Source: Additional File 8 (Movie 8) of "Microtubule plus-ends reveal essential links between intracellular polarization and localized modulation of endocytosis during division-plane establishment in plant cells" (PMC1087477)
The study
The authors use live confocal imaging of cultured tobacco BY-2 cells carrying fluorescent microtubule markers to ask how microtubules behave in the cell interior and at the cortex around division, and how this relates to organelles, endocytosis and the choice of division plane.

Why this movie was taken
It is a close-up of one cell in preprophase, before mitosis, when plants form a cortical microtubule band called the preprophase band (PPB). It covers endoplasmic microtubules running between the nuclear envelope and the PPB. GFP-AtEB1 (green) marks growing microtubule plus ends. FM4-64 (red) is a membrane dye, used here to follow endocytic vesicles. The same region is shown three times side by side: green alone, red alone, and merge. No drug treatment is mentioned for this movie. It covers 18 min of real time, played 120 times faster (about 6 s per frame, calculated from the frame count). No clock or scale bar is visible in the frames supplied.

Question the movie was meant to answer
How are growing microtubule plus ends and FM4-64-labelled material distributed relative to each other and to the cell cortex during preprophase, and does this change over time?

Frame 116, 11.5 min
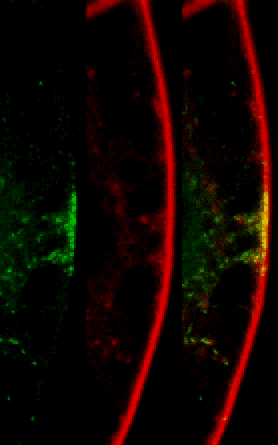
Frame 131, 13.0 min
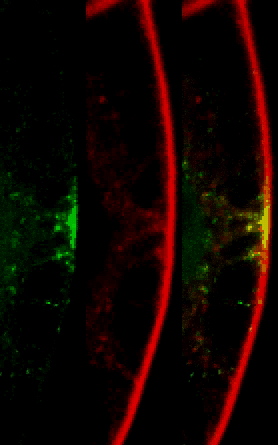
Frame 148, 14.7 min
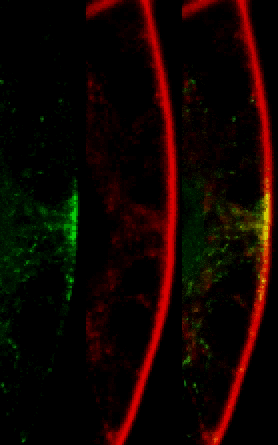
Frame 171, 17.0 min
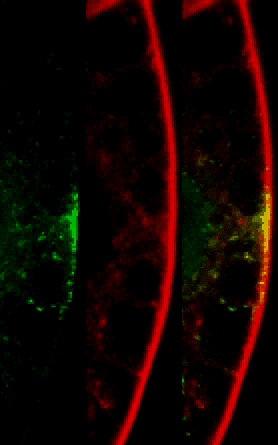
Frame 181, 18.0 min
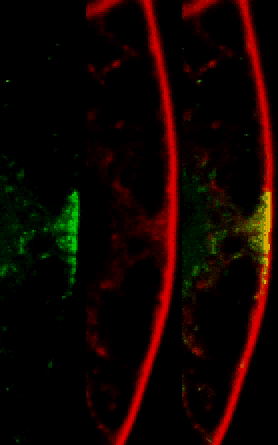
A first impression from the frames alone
Internalised FM4-64 consolidates into one wedge beneath the plus-end-rich cortex, and its late rise exceeds that of EB1. Seen: the separate lower strand foot weakens near 13.6-14.0 min. FM4-64 just inside the membrane then strengthens at the upper/central foot and ends as a wedge matching an EB1 cone at 17.0-18.0 min. By the earlier note measurements, the late FM4-64 rise exceeds the EB1 rise there. Established knowledge: FM4-64 enters by endocytosis and later labels several endomembranes. Inference: late preprophase may actively concentrate endosomes at the future division site, beyond what thicker cytoplasm alone would bring. Dye loading with time and cytoplasm thickening remain strong alternatives, and other strand feet also carry FM4-64.

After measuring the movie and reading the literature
Two cytoplasm feet merge beneath the division band
In one tobacco cell preparing to divide, two cytoplasmic feet at the future division site merge into one, and in the last minutes the membrane dye there rises about as much as the microtubule-tip signal and no more than deeper in the cytoplasm, so extra gathering of vesicles at the site is not shown.

No volume marker, z-stack or second cell exists, so the cause of what follows is untested; this is one merger in one cell.

The preprophase band in this cell is reached by a bridge of cytoplasm from the nucleus. For most of the movie the bridge meets the cortex by two feet with a dark, vacuole-like gap between them. The first reader saw these become one wedge, and this is real. In coordinates that follow the moving membrane, the gap holds little FM4-64 until about frame 120, fills after frame 140 and matches the weaker foot at frames 157-165. It is not smooth: the lower foot recovers near frame 149, and a small hole reappears at frame 181. EB1 changes shape with it.

The second half of the claim, that dye rises more than EB1, fails for the foot as a whole in the late window: 1.17-fold against 1.12-fold, ratio 1.05 (0.97-1.17). Next to the membrane EB1 rises more. In the deeper half of the foot, and with an earlier baseline, dye does gain on EB1 (1.20 and 1.13), but the bridge interior gains more (1.53 and 1.87). Most of the excess at the foot arose earlier in the movie.

Is dye being concentrated at the site? The foot's share of internal dye does not change (1.03-fold, 0.89-1.18). In cytoplasm outlined by green alone, foot dye density rises by 5-33% depending on mask and depth, but the bridge rises by 35-42%, and in none of 18 combinations does the foot gain significantly on the bridge. Filling a gap with ordinary cytoplasm, on top of dye spreading after a 5 min pulse, is enough. A focal plane sliding past a vacuole lobe is the main alternative.

In Movie 6, at a cross wall without a band, a spreading foot gains dye 4.0-fold and EB1 6.8-fold. That is one event, but it shows that a dye-filled foot needs no band. No other opened movie shows dye at a band.

The paper already states that endocytic material aggregates at the band and prints a wedge with red puncta (Fig 4K); Golgi bodies form a belt too (Fig 4O). Later work, as reviewed in PMC6981616, supports endocytosis at the band. This movie neither refutes nor independently supports that.

What remains new is a small description: two feet merging. Against my reading, the foot is always denser in dye than the bridge (40.8 against 22.6 late), and its share was higher in frames 35-65 than at the start, so steady or earlier enrichment is not excluded.

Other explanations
1. Active late concentration of endosomes at the division site (about 10% for this late change). For: foot density highest in the section and rising in some masks; the paper and later EM work place endocytosis at the band. Against: share flat, no gain over bridge. A bridge that is itself being loaded from the foot could hide it; not testable in one plane.

2. Optical change as sole cause: focal plane moving past a vacuole lobe, or membrane flare (about 15%; partial contribution likely). For: edge moves 4-5 px and blur widens. Against: the gap also fills in green, at blur-subtracted depths, while the large vacuole next to it stays dark. No z-stack, so focal shift is not excluded.

3. Bleed-through or display scaling. For: spatial correlation 0.90; images are clipped, 8-bit, compressed, and were processed in Photoshop. Against: red at the foot rose 2.33-fold early while green rose 1.11-fold; excitation was multitracked. Unlikely as main cause, but ratios are display-level.

4. Uptake guided to cortex approached by plus ends (authors' view; a mechanism for rival 1). The co-rise fits, but shared cytoplasm predicts it too, and S6 has it without a band. Not separable here.

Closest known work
PMC1087477 (opened; source, and nearest): same cells, markers and claim that FM4-64 material gathers at the band, with a dye-containing wedge in Fig 4K. What is left as new: only the description of two feet merging in one cell, and the measurement that dye does not gain there over the bridge.
PMC6981616 (opened, passages): reviews preferential endocytosis at the band, citing EM coated pits, the source paper, Dhonukshe 2006 and Karahara 2009 (neither opened). Different species and method.
PMC1190192 (opened, passages): transvacuolar strands and tonoplast sheets in tobacco suspension cells; shows single sections can mislead about vacuole continuity; not preprophase. Cites Kutsuna 2003 on the vacuole through mitosis (not opened).
PMC3395808 (opened, passages): division-site kinesins; nothing returned on endocytosis at the band.
Searches 18-20 and 24-27 found no paper on merging strand feet with an FM4-64/EB1 comparison; the search matches titles and abstracts only.

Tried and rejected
- Fixed boxes: replaced by a membrane-following frame because of drift.
- Repeated or spliced frames: differences show a codec rhythm every 15 frames, no cut at 136-181.
- Membrane brightness as loading reference: flat near 215 at the display ceiling, not usable.
- Other feet in this movie as late controls: rows 335-370 shrink (fraction above 20: 0.19 to 0.03), rows 285-330 rise (0.02 to 0.13); too few pixels to decide.
- Red-selected mask: density flat (47.9 to 49.8), area 44 to 56%; biased by selecting on red, so repeated with green-only masks with resampling, which show some density rise.
- Single-frame-range point estimates from a check (foot 20-32 px, loosest mask: +41% vs bridge +33%) suggested a foot gain; resampling gives ratio 0.99 (0.82-1.18).
- Green-mask cytoplasm outside the band becomes too small late.
- Paired co-rise in S6 is not proof of equal rise: red rises less than green there, ratio 0.58 (0.43-0.75).

